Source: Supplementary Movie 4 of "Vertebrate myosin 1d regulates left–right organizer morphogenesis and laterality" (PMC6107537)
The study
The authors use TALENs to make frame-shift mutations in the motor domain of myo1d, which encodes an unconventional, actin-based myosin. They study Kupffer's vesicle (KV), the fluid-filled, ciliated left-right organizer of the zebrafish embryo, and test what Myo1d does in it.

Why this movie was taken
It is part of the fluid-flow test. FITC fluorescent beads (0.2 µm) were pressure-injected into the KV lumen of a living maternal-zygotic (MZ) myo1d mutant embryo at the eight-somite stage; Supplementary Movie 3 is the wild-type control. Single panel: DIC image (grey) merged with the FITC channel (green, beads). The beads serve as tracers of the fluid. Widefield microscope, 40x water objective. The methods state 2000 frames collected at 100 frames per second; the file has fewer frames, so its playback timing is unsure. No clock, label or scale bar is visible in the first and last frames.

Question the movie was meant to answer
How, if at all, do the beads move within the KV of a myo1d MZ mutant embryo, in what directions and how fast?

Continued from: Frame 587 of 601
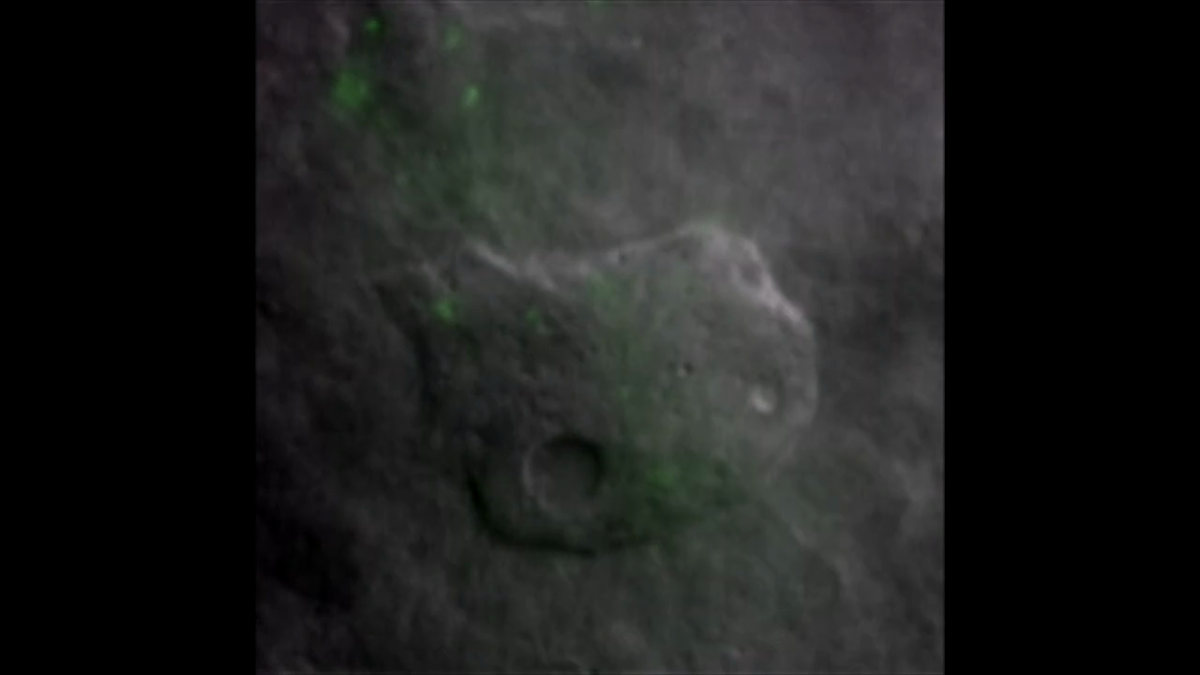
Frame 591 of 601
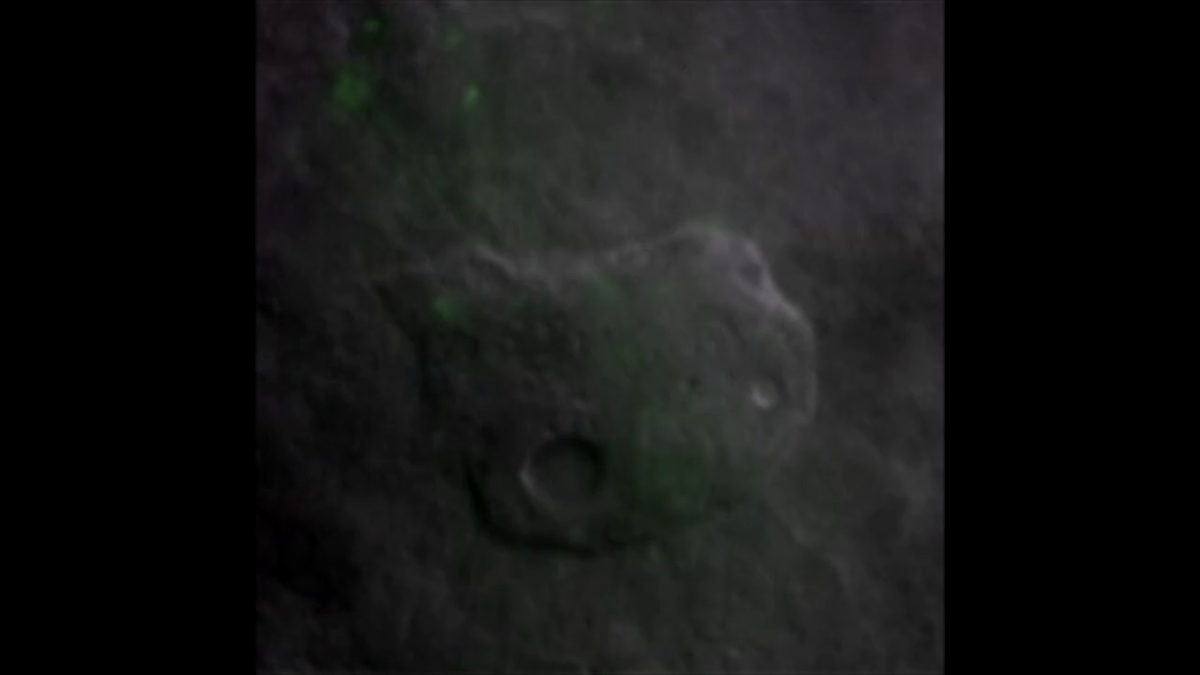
Fluid in the mutant's lumen is still moving, probably in more than one layer. A small FITC spot in mid-lumen shifts about one-twentieth of the vesicle's width away from the notch in one frame, if it is the same bead, and is then lost. That matches the main loop's outgoing arm. The refractile speck nearer the pale body continues the same way, by only about one-thirtieth across the interval. A speck between these two recently moved notchward, so flow probably differs with depth.

In the far lobe, the smaller FITC spot keeps heading notchward, faint but still traceable once the dimming is allowed for. It follows the way earlier beads took to the notched wall. The lobe's brighter bead or cluster barely moves, so the proposed counter-eddy gains no support here; it is now close to the side wall, where drag should slow it.

The mid-lumen spot's loss could be movement out of focus or the fading of the whole field, which leaked beads outside the vesicle survive because they are brighter. The wall holds still and the pale body barely shifts.

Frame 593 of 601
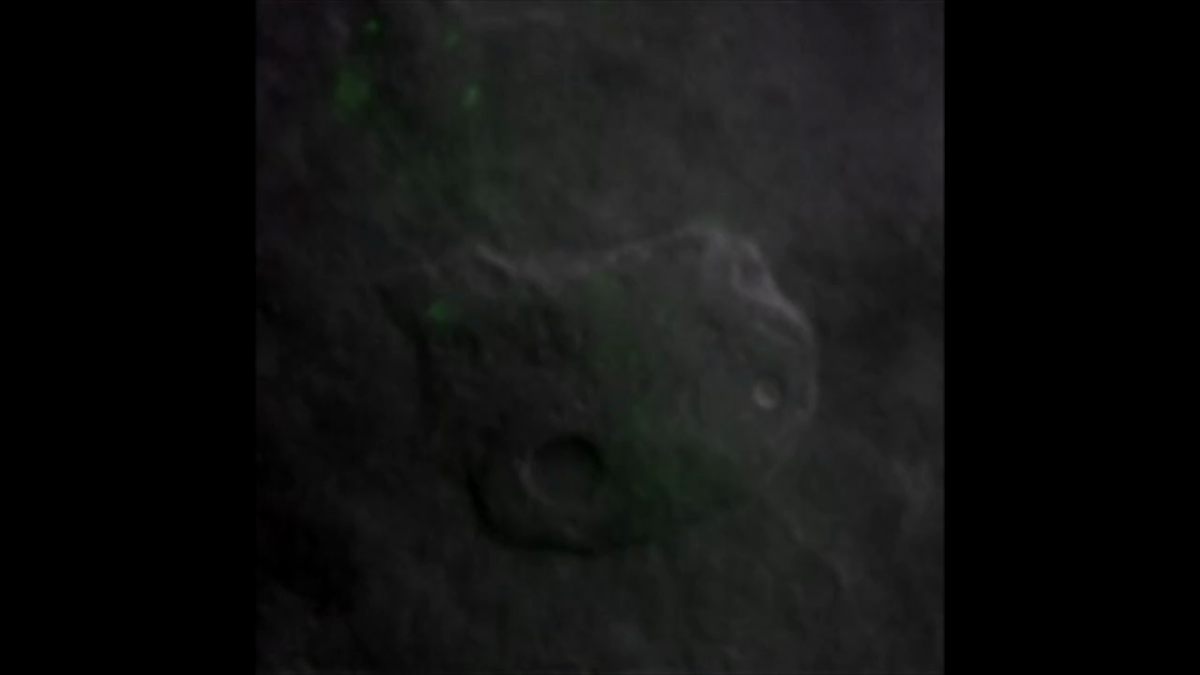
Fluid in the mutant's lumen shows no transport that I can resolve over these two frames. The bright FITC bead or cluster in the lobe farther from the pale body sits slightly nearer its side wall, but the step is no larger than the jitter of its outline in the dimming field. Since frame 587 it has advanced at about a third of its earlier pace. Drag close to the side wall, or motion in depth, would explain that slowing. It suits an outward stream along the notched wall that weakens near the epithelium; with nothing seen returning, it does not establish a counter-eddy.

The refractile speck nearer the pale body disappears within one frame. Loss of focus or the continuing dimming explains this better than fast transport, so the main loop gains no new evidence here.

A rounded profile in the wall above the pale body, probably a lining cell or a vacuole in one, gains a clearer rim, and a fine contour appears just inside the lumen border. The wall's outline stays put, so a small focus change is likelier than cell movement. The pale body barely moves.

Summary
Kupffer's vesicle is a closed epithelial sac. In wild-type embryos, dynein-driven motile cilia stir its fluid into a circulation that sets left-right asymmetry. In this MZ myo1d mutant, beads and refractile bodies were carried along by the fluid while the wall held still, so cilia, not seen here, are the likeliest driver.

Movement first showed at frame 11, when a bead and the pale body shifted toward the notch. From about frame 97, FITC spots followed a shared curved route from the notch to the rounded profile, along the far side wall and back, and beads reused its arms until the end. Refractile granules turned the same way around a point in mid-lumen beside the rounded profile. Transport was uneven: a mid-lumen cluster crept over frames 323–361, and beads left the loop at the notch for the far lobe, once before frame 80 and again from frame 545. The pale body turned about eight times in a small orbit up to frame 250, in the main loop's sense, then drifted inward. Bead identity was often inferred. If the file covers the whole recording, it spans about 20 seconds, but that is uncertain.

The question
The movie answers this partly. Beads move directionally in the MZ myo1d mutant, in one main, off-centre circulation, clockwise as displayed, with a side stream into the far lobe. Beads in the wild-type control (Movie 3) also circulate clockwise as displayed, so the sense is not reversed if both embryos were mounted alike. The control lumen is rounder and at least 1.7 times wider at the same display scale.

Mutant beads ranged from near stalling to about one-eighth of the vesicle's width in five frames. If scale and timing match, they move at least as fast on the quick arms as a control bead near its wall, so this embryo shows no obvious loss of local speed. Without a scale I cannot give micrometres per second. Another group, tracking beads in many embryos, found motile cilia but slower angular flow and often erratic patterns in MZ myo1D mutants [PMC5955935]; one embryo cannot test that.

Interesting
1. The lobed, notched lumen may divide the flow. In the far lobe, granules on average move outward along the notched wall and then away from it, in both halves of the movie, and meet fluid climbing the side wall. Fluid that converges there must leave the plane, so the flow is three-dimensional; a closed counter-eddy was not shown. Poor inflation without Myo1d could cause this shape, but injection or focal plane could too. MZ myo1D vesicles are smaller in other work, yet restoring their size did not restore laterality [PMC5955935]. Confidence is moderate for the divided flow, low for its cause. Three-dimensional lumen imaging in uninjected siblings, with mapped cilia and modelled flow, would test it.

2. The large rounded profile persists throughout, and beads seem to pass above or below it. It may be a bulging cell or wall fold; its shading argues against a watery vacuole. A smaller profile in the wall above the pale body could be a cell or a retained vacuole, and the authors' other movies are described as showing enlarged vacuoles in mutant lining cells. That would hint at a trafficking defect limiting lumen growth. Confidence is low. Membrane and vacuole markers with myo1d rescue would test it.

3. The pale body's small orbit takes a few dozen frames per turn, much slower than a ciliary beat, so a local eddy is likelier than one cilium striking it. It may be a detached cell or droplet, perhaps on a slack tether. I am confident of the repeated turning, not of its cause. Membrane and nuclear labels with fast volumetric imaging would distinguish these.

